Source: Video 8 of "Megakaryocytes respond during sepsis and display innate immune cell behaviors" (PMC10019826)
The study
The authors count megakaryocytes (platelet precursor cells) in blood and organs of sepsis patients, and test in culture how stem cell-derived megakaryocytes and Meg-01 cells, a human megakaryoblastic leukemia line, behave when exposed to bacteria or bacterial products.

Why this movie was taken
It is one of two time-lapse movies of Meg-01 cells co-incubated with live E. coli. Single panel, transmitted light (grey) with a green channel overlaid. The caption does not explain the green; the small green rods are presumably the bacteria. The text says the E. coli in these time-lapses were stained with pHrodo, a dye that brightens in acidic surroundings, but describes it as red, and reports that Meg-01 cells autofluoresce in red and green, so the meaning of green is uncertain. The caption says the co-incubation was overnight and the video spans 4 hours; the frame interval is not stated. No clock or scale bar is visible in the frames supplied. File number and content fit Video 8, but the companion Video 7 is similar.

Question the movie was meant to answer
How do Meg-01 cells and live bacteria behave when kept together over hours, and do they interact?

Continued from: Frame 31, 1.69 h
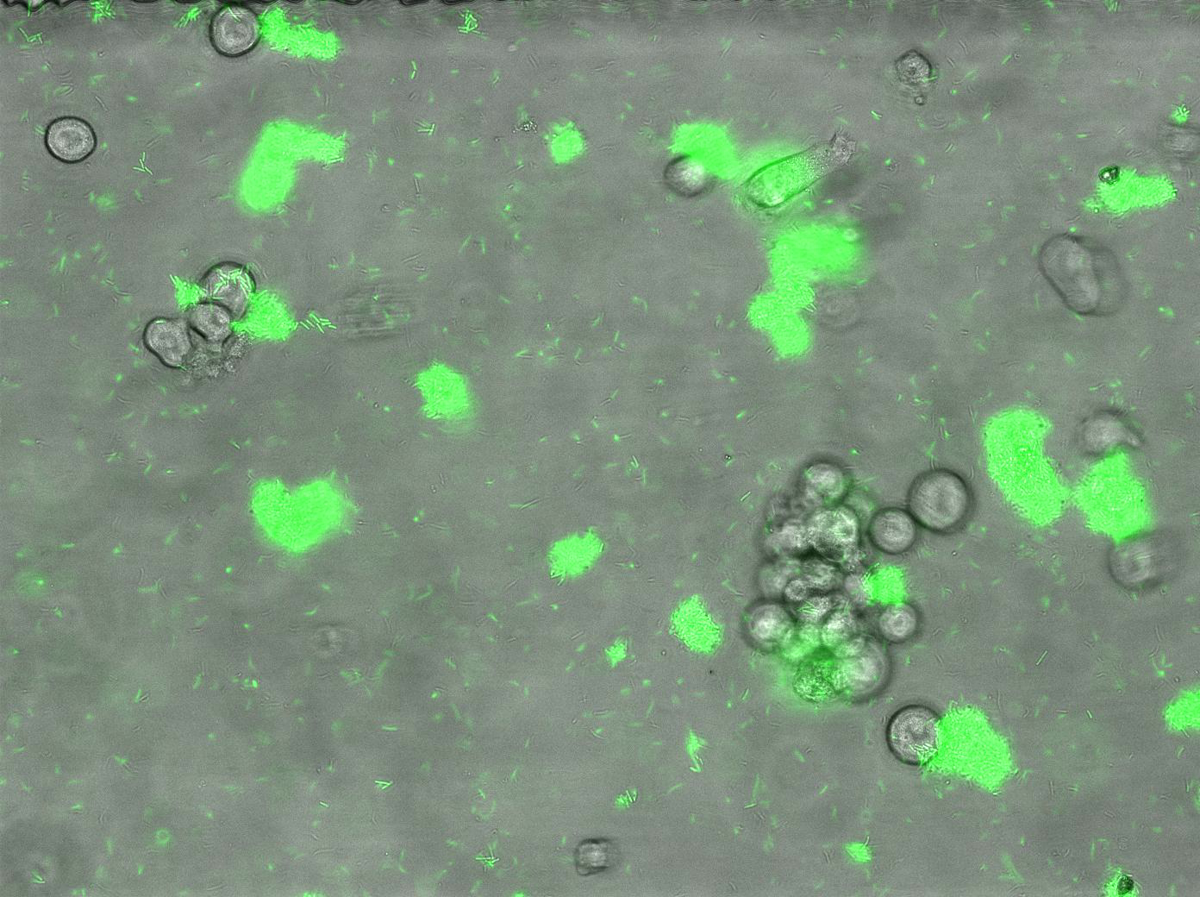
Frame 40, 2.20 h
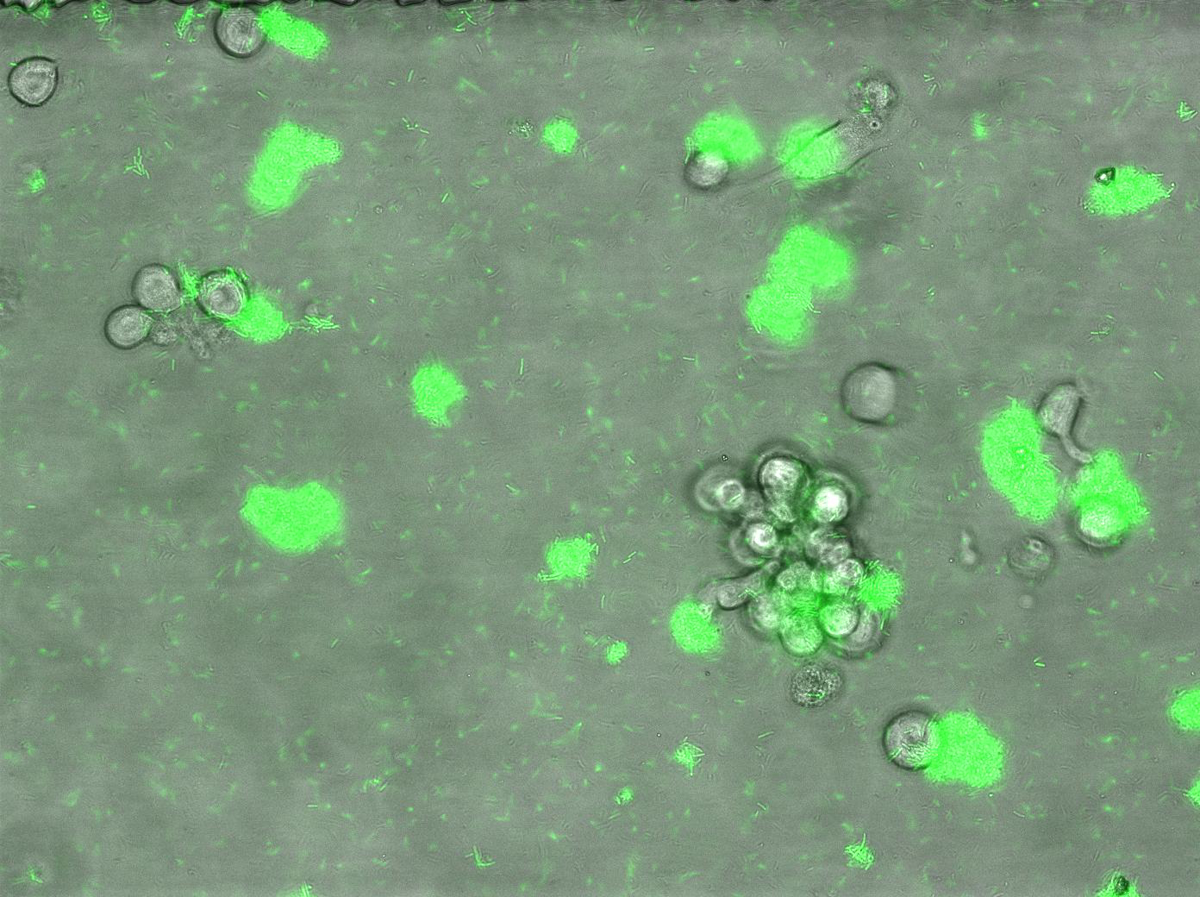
Some Meg-01 cells are now putting out long, narrow processes, more drawn out than the earlier sheets. The cell above the right-hand paired masses shows this most clearly: a short stalk at 1.92 h lengthens by 2.14 h, and by 2.20 h the body tapers into a curved process ending at a mass. The tip may be gripping bacteria, or the body may be pulling away from an attached tail; it carries no platelet-like beads.

A small, knobbed fragment appears beside the large cluster at 2.08 h, next to a cell that bore a round knob at 2.03 h, and drifts off. It could be a platelet-like particle, a bleb from a dying cell or debris, because its release is not caught.

The upper-middle cell's extension thins into straight strands, partly hidden by bacteria. A granular cell draws in to its far end, suggesting tethering and traction.

The large cluster incorporates the drifting pair, then lifts from focus; another cell touches it at 2.03 h but separates, so contact does not guarantee adhesion. At its lower edge, the granular body now stands apart.

Most E. coli masses barely enlarge, so docking has slowed, yet the haze between them rises by about 60%, perhaps from unfocused free bacteria.

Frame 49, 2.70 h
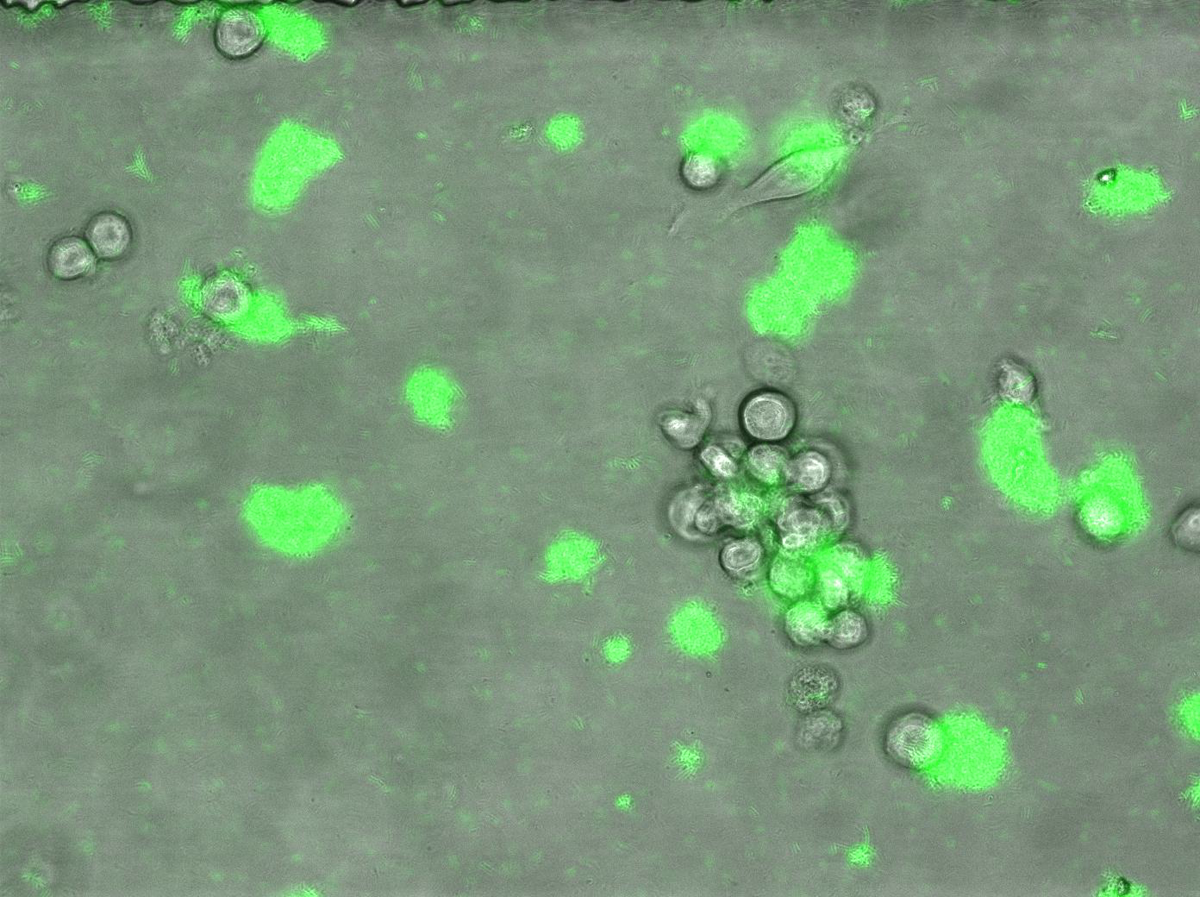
Some Meg-01 attachments now hold while others let go. In the smaller cluster, the two cells without obvious bacteria leave as a pair between 2.37 and 2.48 h, whereas the cell wedged among E. coli stays, as expected if bacteria help anchor it. One flank of the large cluster stays lodged against its bacterial mass; on the opposite flank a cell lies against another mass at 2.31 h and has drawn back by 2.42 h, so that contact was reversible. The cluster recruits the large drifting cell by 2.37 h and keeps it.

The process of the cell above the paired masses lets go of the far mass by 2.31 h, then shortens and blurs. It is knobbly and bent by 2.48 h, points toward the neighbouring mass at 2.59 h, and is no longer visible from 2.65 h. The knobs briefly resemble proplatelet beads, but retraction or blebbing is likelier, and no shedding is visible.

The upper-middle cell becomes a spindle with bacteria over one end and a lengthening tail from the other, suggesting polarised adhesion and traction. Its exposed body lacks distinct bright rods, weakening the case for uptake.

Fluorescent free rods in view fall from about 210 to 35 between 2.25 and 2.70 h. They also thin out in transmitted light, so fading alone is not enough; joining masses or leaving the focal plane is likelier. Several small masses begin to enlarge from about 2.5 h.

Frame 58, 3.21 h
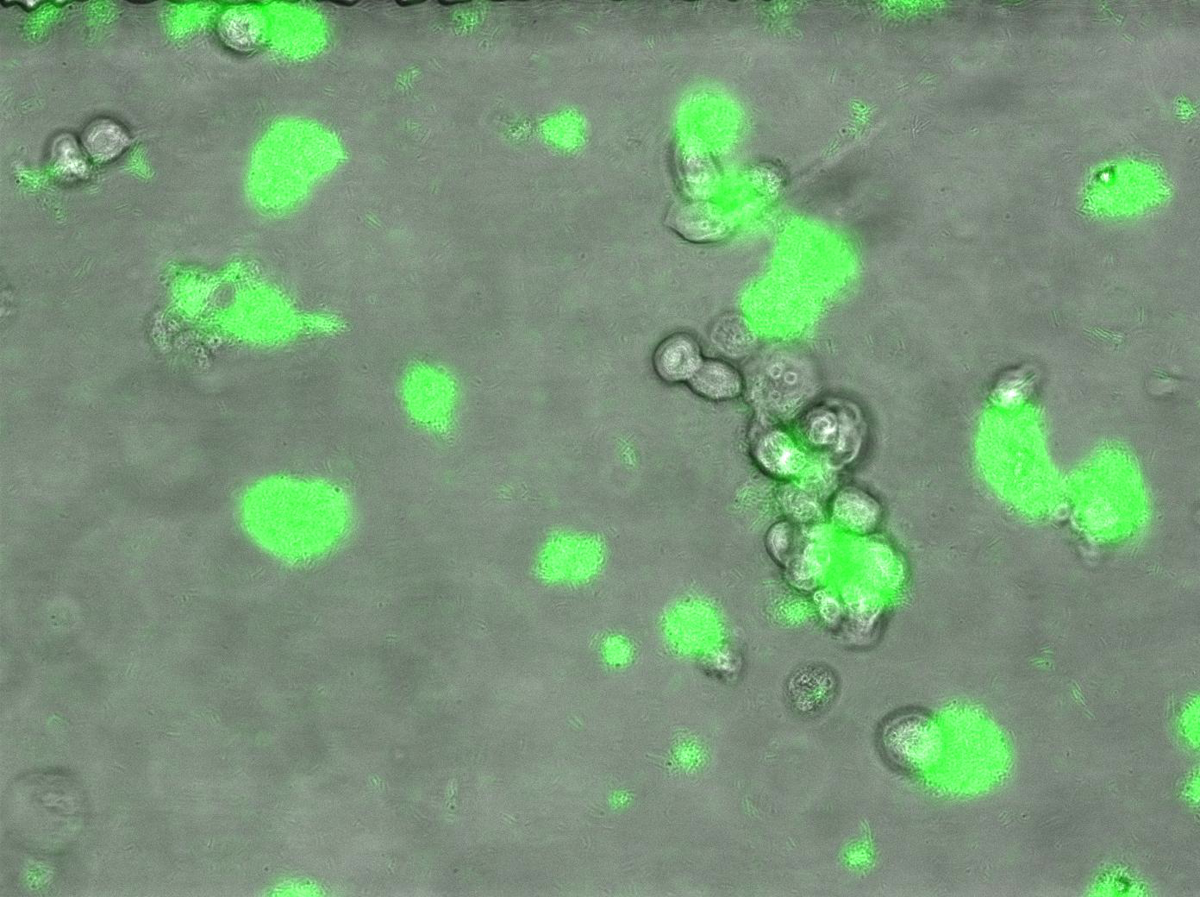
The E. coli masses are now growing from within, while Meg-01 cells convert adhesion into traction. Isolated masses cover about 25 to 45% more area than at 2.70 h although almost no free rods remain to join them, so division is the likeliest cause.

The upper-middle cell draws in its tail by 2.82 h and shortens into a compact body; its bacterial mass shifts with it to meet the two-lobed mass, while the granular cell follows inward, supporting a tether between them. Fine strands remain behind, resembling retraction fibres.

The large cell recruited to the cluster constricts into two lobes joined to it by a narrow neck, swings outward, becomes pear-shaped by 3.04 h, then is two-lobed again. This reversibility argues for cortical contraction rather than division. The cluster itself narrows into a chain, and a pale, vacuolated cell appears within it, perhaps swollen and dying, perhaps thinly spread.

Above the paired masses, another knobbly process forms by 2.93 h and is gone by 3.15 h, again without visible shedding.

In the smaller cluster, bacterial signal closes around the cell among the E. coli, a small bleb-like body shows at its edge near 3.04 h, and its round outline is lost between 3.15 and 3.21 h, leaving a narrow gap. Collapse among growing bacteria is likely, though displacement is possible. A granular body drifts to another mass and lodges beside it.

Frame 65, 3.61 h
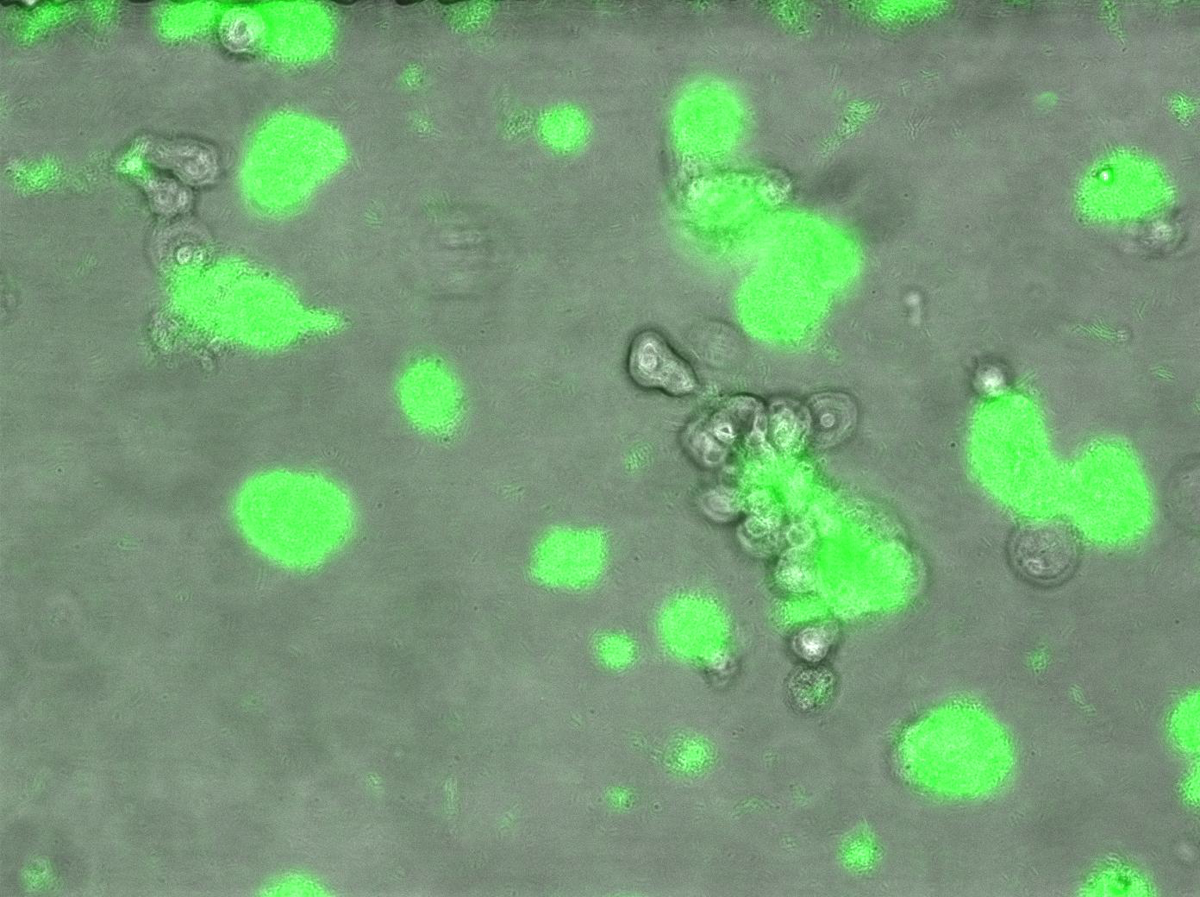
E. coli growth is now overtaking some Meg-01 cells, and the large cluster is coming apart at its upper end. Isolated masses gain another 20 to 60% in area since 3.21 h with free rods nearly absent, which fits division, and the bacterial signal along the cluster's flank enlarges too as the remaining cells fan out beside it.

The large cell at the lower mass turns granular at 3.27 h, flattens and pales with a bleb-like bulge by 3.38 h, then disappears under or behind the bacteria by 3.55 h. Loss of its bright, round outline suggests membrane damage, although defocus could contribute and no dye reports death. In the smaller cluster, the gap where a cell had stood fills in by 3.61 h.

The pale, vacuolated cell stays visible to 3.44 h and is gone by 3.49 h, leaving scattered rods. Such a quick loss would fit rupture, but departure from focus would too. With that link gone, the two-lobed cell shortens and separates from the cluster by 3.61 h. The upper-middle cell loses its curved process and fine strands between 3.55 and 3.61 h, and bacteria hide most of it.

A round cell settles against the paired masses by 3.49 h. The upper-left pair rearranges around a bacterial tuft and chains with a newly arrived cell toward another mass, again suggesting bracing or bridging through bacteria. Uptake remains unproven.

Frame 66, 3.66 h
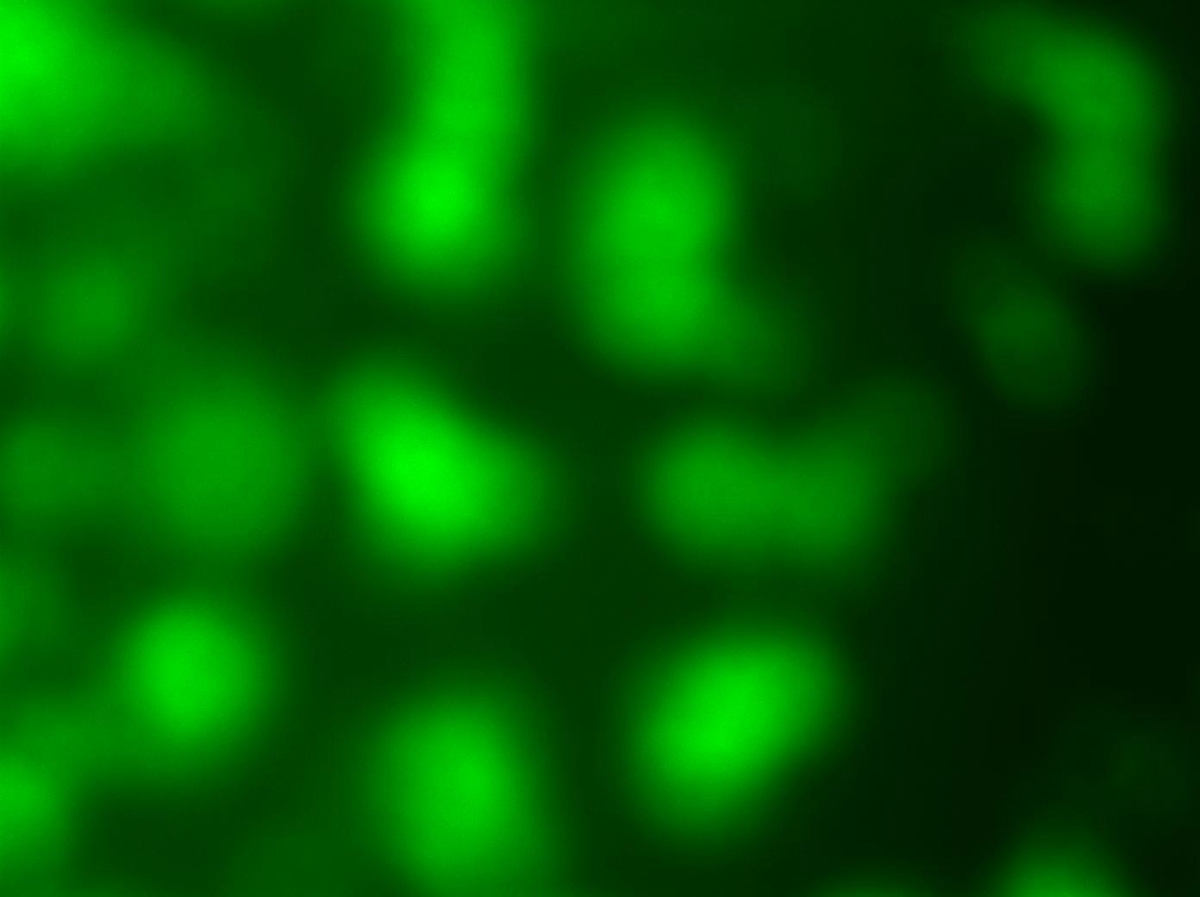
Nothing in this frame shows a new behaviour of the Meg-01 cells or the *E. coli*. The transmitted-light image is missing and the fluorescence is far out of focus, so the cells cannot be seen and their disappearance is not evidence of lysis, detachment or engulfment.

The bacterial signal is still gathered into separate patches, so at least some *E. coli* remain aggregated. These patches do not line up convincingly with the masses seen about three minutes earlier. Growth could not rearrange masses that fast, so the view has probably jumped to another plane or field, or the chamber was disturbed. Because defocus spreads light and merges neighbours, the broad patches do not show bacterial growth, and the glow between them does not show dye release or acidification.

The last readable state is therefore the one at 3.61 h: Meg-01 cells and bacterial masses in close contact, with attachments that form and break and uptake unproven.

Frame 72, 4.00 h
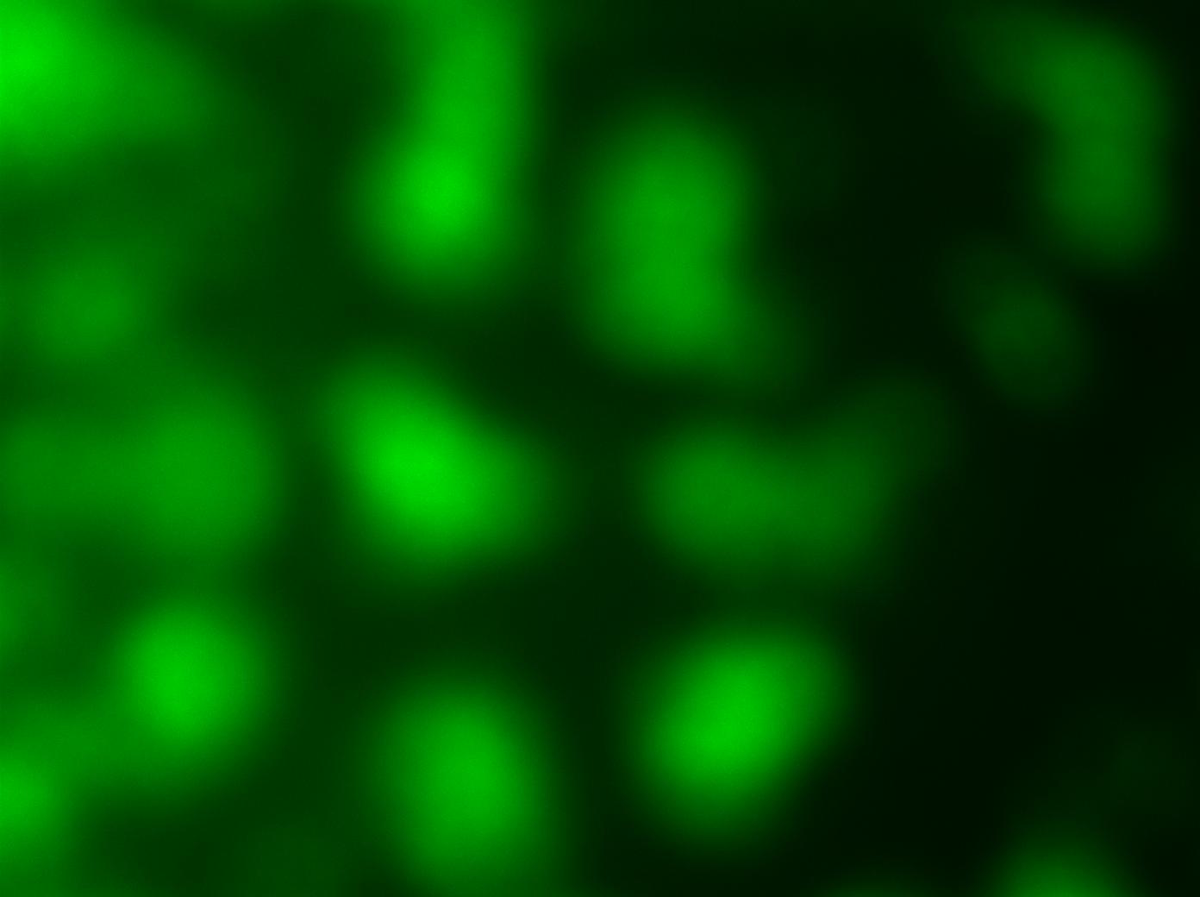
The E. coli aggregates hold their places for these last 20 minutes, so they are probably settled or stuck to a surface or to cells, and no longer drifting and merging as they did early on. Nearly every patch keeps its position and outline. The one modest exception is a broad patch that shifts toward its fainter neighbour by about 3.83 h and then stays, perhaps a loosely held mass settling. This steadiness means the change just before 3.66 h was a single jump in view or focus, not continuing disturbance.

Fluorescence falls by roughly 10 to 20% at the peaks of the main patches and by about a third in the haze between them, fastest in the first few minutes. Slow focus drift or settling of unfocused bacteria, with some photobleaching, explains this better than bacterial death or dispersal. There is no sign of the brightening expected if pHrodo-stained bacteria were entering acidic phagosomes, although defocus could hide a few such events. The main patches do not clearly enlarge, unlike the masses up to 3.61 h, but blur this strong could hide modest growth over 20 minutes. The Meg-01 cells remain unseen, so their final state and bacterial uptake stay unresolved.

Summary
Meg-01 cells, a leukemic stand-in for megakaryocytes, share their medium with E. coli that first clump and later grow. Rods are scattered at 0.00 h, clumped by 0.96 h, and gathered into fewer, larger masses by 1.69 h; merging explains this phase better than division. The masses then stay about the same size until roughly 2.5 h. By 3.61 h isolated ones have enlarged steadily, their area doubling in about 45 to 90 minutes with almost no free rods left to join, so division probably drives this second phase.

The Meg-01 cells respond mechanically. Single cells spread and round up within minutes. From about 1.2 h one cell extends sheets, then becomes a spindle, and it retracts its tail by 2.82 h, probably through actin-driven adhesion and contraction. Near another mass, a cell repeatedly makes and loses processes (1.92 to 3.15 h) without visible shedding. The large cell cluster tumbles, recruits cells, narrows into a chain by 3.21 h and partly separates by 3.61 h. Between 3.15 and 3.55 h at least two cells in contact with growing masses lose their outlines. From 3.66 h only defocused fluorescence remains, so the cells' final state is unknown.

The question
The movie answers this partly. It shows close, repeated contact: bacterial masses rest against cells (0.96 and 1.69 h), border cells that change shape, and sometimes seem to link cells (3.21 h). In the spindle cell, bacteria lie over one end while the tail extends from the other (2.70 h). Some contacts last while others break, and some rods that seemed attached to cells were probably stuck to the chamber floor. Specific binding is therefore likely for some cells but not proven. Late on, bacteria grow over several cells, and a few of these look damaged, but no marker reports death. Uptake and acidification are not shown, because the signal often overlies cells, its meaning is uncertain, and bacteria outside cells also shine. Megakaryocytes are reported to internalise E. coli in other work (PMC12653910). Frames from 3.66 h cannot help. Without bacteria-free cells, causation also stays open.

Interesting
E. coli aggregates away from Meg-01 cells. In other E. coli, clumping depends on adhesins such as antigen 43 together with motility (PMC5056481), and Meg-01 cells are reported to release bacteria-trapping chromatin in response to live E. coli (PMC12653910). Either could act here. In sampled frames of the companion recording, bacteria stay mostly as dispersed specks and small clumps, so large masses are not inevitable. I am confident of the clumping, not its cause. Bacteria in fresh or Meg-01-conditioned medium, with or without DNase, and adhesin mutants would test it.

Meg-01 processes near bacterial masses extend and retract, one leaving fine strands like retraction fibres. This could be traction on bacteria or ordinary adhesion, and is less likely to be abortive proplatelet formation. A knobbed fragment near the large cluster at 2.08 h could be a platelet-like particle or a bleb. I am confident of the reversibility, unsure of the trigger. Actin and tubulin reporters, cytoskeletal inhibitors, and bacteria-free or killed-bacteria controls would separate these.

Some small, isolated E. coli clumps roughly triple their total fluorescence between 2.20 and 3.61 h without dimming per area. A fixed surface stain should be diluted by division, so the bacteria may make the fluorophore themselves; clipped brightness, thicker clumps or a pH-sensitive dye could mislead. I am moderately sure. Knowing the strain and stain, or adding a separate surface dye, would settle it.

